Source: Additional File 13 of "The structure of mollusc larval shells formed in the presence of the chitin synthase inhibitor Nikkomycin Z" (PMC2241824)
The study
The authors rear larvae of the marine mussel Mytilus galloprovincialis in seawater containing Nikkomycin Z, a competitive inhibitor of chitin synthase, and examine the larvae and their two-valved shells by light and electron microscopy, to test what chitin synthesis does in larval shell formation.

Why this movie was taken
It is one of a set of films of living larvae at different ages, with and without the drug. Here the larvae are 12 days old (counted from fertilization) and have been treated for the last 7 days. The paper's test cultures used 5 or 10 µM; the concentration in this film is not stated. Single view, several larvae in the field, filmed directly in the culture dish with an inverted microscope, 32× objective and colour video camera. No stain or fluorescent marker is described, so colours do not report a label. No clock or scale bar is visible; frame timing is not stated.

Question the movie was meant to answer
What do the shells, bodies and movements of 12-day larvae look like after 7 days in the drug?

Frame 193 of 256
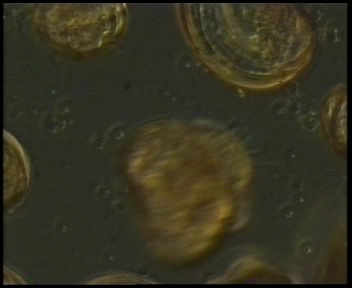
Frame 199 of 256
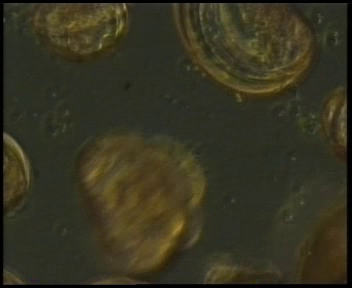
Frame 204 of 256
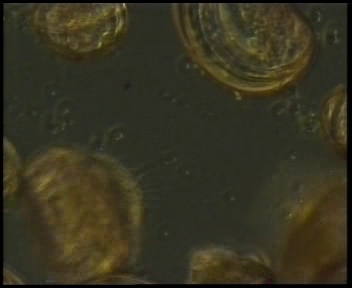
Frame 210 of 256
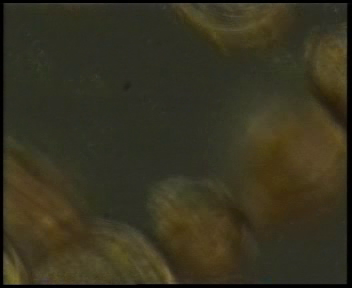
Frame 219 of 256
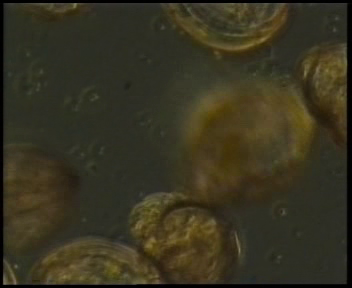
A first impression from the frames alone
Larva glides hinge first with its ciliated velar crescent trailing. Frames show the indented dorsal side leading and the hair-bearing crescent trailing over a sustained path, while settled shells and particles near the path stay fixed. The same larva had crept toward its velum side earlier (about frames 148-165). Established knowledge: veligers normally swim with the velum leading. Inference: reversed or redirected ciliary thrust, abnormal velar posture because the tissue cannot be positioned by its retractors, or interaction with the floor. A passive push is not excluded.

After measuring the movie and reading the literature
Mussel larva moves hinge first, cause unsettled
One drug-treated mussel larva moves almost a body length with its hinge in front and its swimming organ behind; for the first half a loose neighbour moves in step with it, so it may have been carried, and the film cannot show that it swam backwards.

The test that would settle the cause, free particles showing the water or a readable ciliary stroke, could not be run on this film.

What is seen is one event. A mussel veliger normally travels with its velum, the ciliated swimming organ, in front. Here one treated larva goes left by about 120-133 pixels, some 0.8 of its length, between frames 183 and 204, with its indented hinge side leading and the haired crescent trailing. Settled shells shift 2 pixels or less sideways, so the stage did not move; stage moves start at about 205. The earlier creep toward the velum side is real but only about 8 pixels.

The larva is not alone. Its lobed neighbour goes left by 56 pixels, and over frames 184-197 the two change speed in step: r = 0.92, and 0.87 after differencing, while clear water opens between them. That favours something outside the larva for the first half. I chose this window after seeing the trace. Sliding it later lowers r to 0.48 and then 0.26, and the two were already weakly coupled beforehand (0.47).

The second half speaks against simple carriage. In frames 198-204 the larva covers 65.6 pixels and the neighbour 19.0, with no coupling (differenced r = 0.00). A third, blurred larva moves left too, but not in step (r = 0.16). So at most about half of the travel is matched by another body. The rest could be faster water above the floor or the larva's own cilia.

Two other travels could be scored, and both go velum first: one control larva in S7 (frames 222-226, about 94 pixels right against 7 for a settled one) and one treated larva in S14 (frames 108-124, about 87 pixels down against 8). Sheets from S8, S12 and S15 gave no hinge-first case but were not tracked. Two cases cannot show that hinge-first travel is unusual or due to the drug.

The source paper reports the unretractable velum (Fig 4) and, for this treatment, 5-8% survival at day 12 (Fig 2, S11), but no travel direction in the passages read. The nearest outside result is velar posture shaping swimming in snail larvae (PMC3867405). What is left as new is a single unexplained event.

I put carriage for at least the first half at 45% and misdirected own thrust at 35%. Reversal of the ciliary stroke has no support here. Filming many treated and untreated larvae with tracer beads would decide.

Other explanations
(1) The larva's own cilia, thrust misdirected by the posture of the partly extended velum or by contact with the floor: about 35%. For: 198-204 travel is largely its own, with no visible contact, and coasting stops at once at this size (established physics). Against: in-step neighbour at first; stroke not seen.
(2) True ciliary reversal: about 7%. Not excluded, but nothing shows it; radiating cilia are also visible in a control larva swimming velum first.
(3) Push-off as the lower velar lobe unfolds against the neighbour (178-187): about 10%, as a starter only. For: the coupling is strongest when the two were close. Against: the neighbour follows rather than recoils, and travel continues after separation.
(4) Stage motion: below 2% for 188-205.
A mixture of carriage and own thrust is also possible.

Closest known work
PMC3867405 (opened): snail (Crepidula fornicata) veligers; swimming speed goes with velar area and the velum-shell distance, and the authors suggest larvae adjust swimming by velum extension or orientation. Same: velar posture shapes propulsion. Differs: untreated snail, speed rather than backward travel; 'backward' and 'velum first' gave no match.
PMC2241824 (opened; source): the same treated larvae and unretractable velum; no direction of travel.
PMC7017327 and PMC4117565 (not opened, abstracts only): neuronal control of cilia; velum activity under low salinity in a snail.
Left as new: one hinge-first travel in one treated mussel larva, cause untested. Five searches gave no report of hinge-first swimming in bivalve veligers.

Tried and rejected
Stage drift: rejected for 188-205. Coupling of larval speed to background wobble: r = 0.13. My first claim that three loose larvae move together was narrowed to two: the third shares only the direction. My claim of mostly passive carriage was narrowed to the first half. Undifferenced r is 0.53 for the whole span and 0.26 from frame 190. Baseline before the glide, 170-183: r = 0.47 with almost no net travel, so some coupling exists beforehand. Template tracking of the blurred larva stuck at the frame edge before 200 and was replaced by an edge threshold. The neighbour's y is clipped at the image bottom. Floor-speck tracking lost lock once the larva covered the specks.

